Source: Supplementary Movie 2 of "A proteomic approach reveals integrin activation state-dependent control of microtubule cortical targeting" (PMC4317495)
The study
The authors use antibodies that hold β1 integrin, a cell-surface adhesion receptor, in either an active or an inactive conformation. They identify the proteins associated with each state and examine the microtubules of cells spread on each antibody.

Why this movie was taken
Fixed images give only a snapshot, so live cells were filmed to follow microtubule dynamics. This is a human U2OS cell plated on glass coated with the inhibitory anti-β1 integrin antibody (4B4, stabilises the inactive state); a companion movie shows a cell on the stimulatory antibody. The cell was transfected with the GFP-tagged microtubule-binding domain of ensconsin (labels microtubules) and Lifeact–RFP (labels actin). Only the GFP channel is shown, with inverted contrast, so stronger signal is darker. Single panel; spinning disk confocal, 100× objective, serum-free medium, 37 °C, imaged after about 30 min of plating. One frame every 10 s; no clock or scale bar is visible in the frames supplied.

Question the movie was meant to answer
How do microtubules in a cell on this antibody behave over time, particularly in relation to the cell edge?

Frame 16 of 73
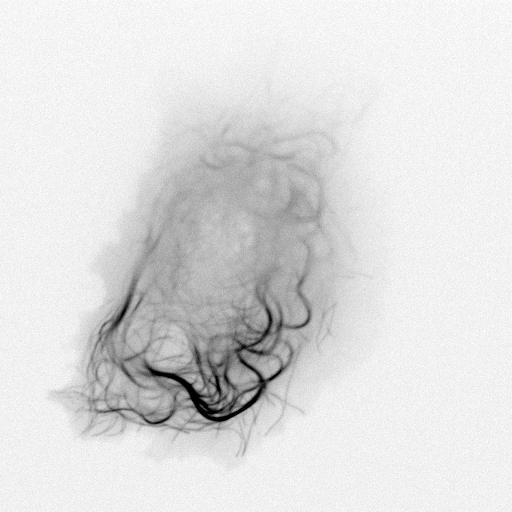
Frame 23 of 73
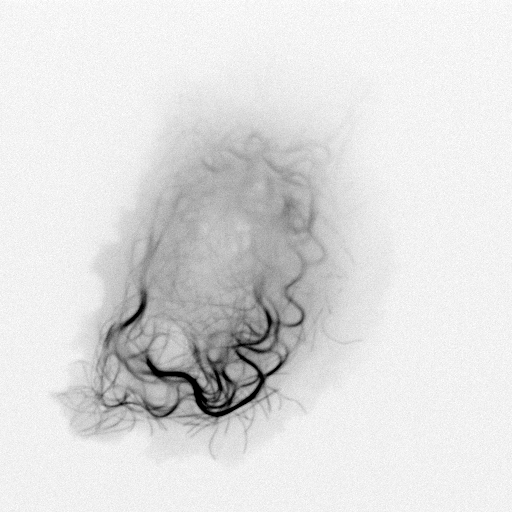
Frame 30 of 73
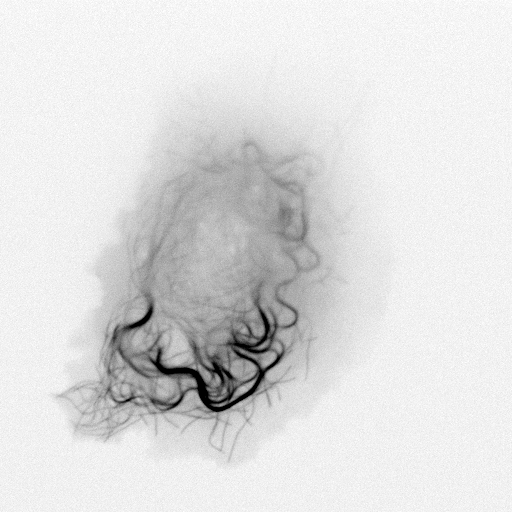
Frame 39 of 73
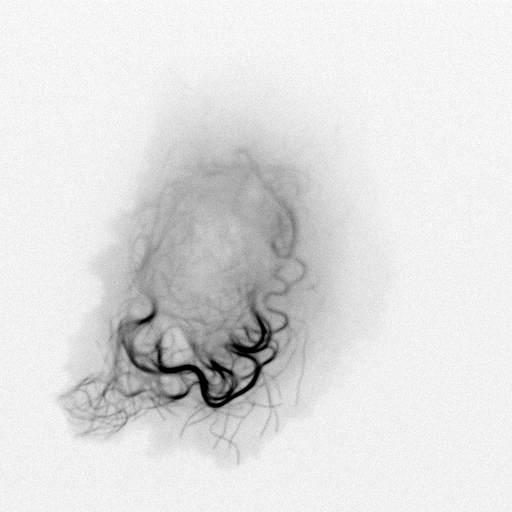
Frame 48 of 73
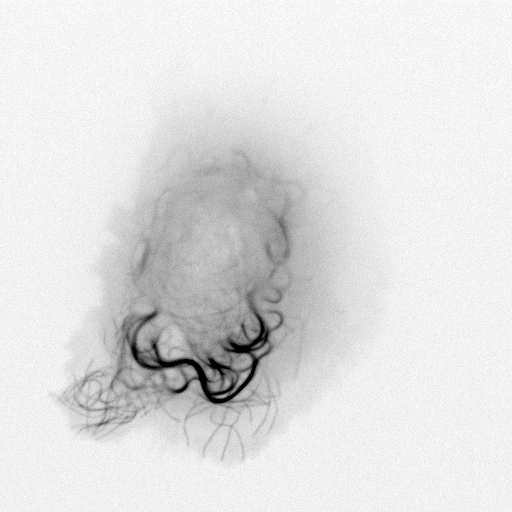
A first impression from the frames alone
Array withdraws while the edge stays put, leaving a wide lamella with few microtubules. Seen: the U, zigzag and far-end bundles move toward the nucleus, while the outline beyond the U and on the opposite flank changes little, so a broad strip with only scattered thin threads opens. Inference: array position and edge position are uncoupled; the edge can be maintained for minutes without a dense array behind it. Poor microtubule capture at inactive β1 sites, fast actin flow, or contraction limited to the cell body could each explain this.

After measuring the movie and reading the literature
Microtubules leave a cell edge that stays put
In one cell held on an antibody that keeps β1 integrin inactive, the dense microtubule network moves inward by several micrometres in 12 minutes while much of the nearby cell edge barely moves; whether the antibody causes this is untested.

First, what could not be tested. Whether inactive β1 integrin causes this withdrawal rests on one live U2OS cell against one, and what drives it cannot be seen because the actin channel was not supplied. The only other live cell on this antibody, a HeLa cell, keeps a steady comet-poor crescent and does not withdraw. In other movies the withdrawal repeats in 0 of 4.

What is seen in this one cell is clear. In 3 of 7 sectors the dense array leaves an edge that nearly holds. Below the U-shaped bundle the front moves 7.7 µm inward while the outline moves 1.5 µm; at lower right the front retreats 4 µm while the edge creeps forward (scale). Microtubule coverage of the outer 5 µm falls three- to four-fold on these two sides. The right flank, sparse from the start, empties. But the upper-right edge itself retracts 6 µm, the retreat began before frame 16, the faintest thread front at lower right barely moves, and the upper cell is partly out of focus.

Why does the margin empty? Filaments are carried inward throughout the outer cell. A lobe at the corner has the fastest inward movement, up to 1.6 µm/min, yet stays full. A budget of the outer 5 µm shows the largest net supply there, 0.23–0.36 µm² per µm of edge per minute, against −0.05 to 0.16 in the three emptying sectors. So, inside this cell, local refilling is the better account of which regions empty. The measure favours dense regions and is noisy.

The same budget did not support extending this to the antibody. The cell on the activating antibody has high supply early, but later values overlap those of the emptying sectors, and its lower-left margin also thins. Inward movement near the edge also speeds up in the inhibitory cell and ends faster than in the other, so stronger sweeping, contraction or partial rounding may contribute. I lowered my confidence accordingly.

The paper already shows the end state in fixed cells, including broad microtubule-poor margins on this antibody, and names retrograde flow as a partial hindrance. It tracks individual tips in this very cell but does not plot array against edge. Microtubule-free rims with unchanged actin flow are known elsewhere. What remains new is a single-cell time course and one telling lobe. Many cells with Lifeact flow and adhesion labels would decide it.

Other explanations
1. Accelerating inward flow or cell-body contraction in a poorly attached or rounding cell, with lamellae left stuck (0.3; may act with the best reading). For: outer flow speeds up over the movie, upper-right edge retracts 6 µm, haze gathers, bundles fold into zigzags. Against as sole cause: the lobe has the fastest flow and stays full.
2. Net depolymerisation from the rim (0.1). For: ridge pixels in the lower sectors fall 6593→4002. Against: thick bundles stay coherent and translate, and summed sector signal falls only 12%. Bundling or bleaching could lower the ridge count.
3. Probe-induced bundling (contributor, 0.05 as main). For: thick saturated bundles in both U2OS movies. Against: fixed cells stained for tubulin on 4B4 have microtubule-poor margins.
4. Focus drift (0.05). For: the upper cell is out of focus and frame 15 reveals hidden filaments. Against: sharp lower threads to frame 72.

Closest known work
Nearest, opened: PMC4317495 (source). Same cell and same microtubule-poor margin on inactive β1, with cytochalasin and residence data. Left as new: only the time course, in one cell, of an array moving in from a held edge, and one lobe that stays full despite fast inward flow.
PMC12718634 (opened): Cyri-b knockout melanoma cells have a microtubule-devoid leading-edge area with unchanged actin retrograde flow; different cause, no withdrawal from a held edge in the passages read.
PMC4995097 (opened): talin–KANK1 recruits cortical microtubule stabilising complexes; possible mechanism, but perturbs KANK rather than β1 state.
PMC2535565 (opened): lamellum flow 0.05–2.5 µm/min, faster in early spreading; contains our 0.5–1.6 µm/min.
Leads from memory, not opened: Waterman-Storer & Salmon 1997 and Gupton 2002 on rearward microtubule flow; searches did not return them and guessed ids were not in the collection.

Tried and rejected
Dropped from my first version: 'inward flow is much the same on both antibodies, so replacement is the difference between them'. The edge-matched test shows faster late flow in Movie 2 and overlapping late supply. A first run of that test returned no output and was rerun with a coarser step. EB3 area segmentation failed. Ridge fronts at top and upper right are unusable. 'Starts at frame 16' and 'edge fixed all round' are rejected. Focus-only explanation rejected for the lower half.

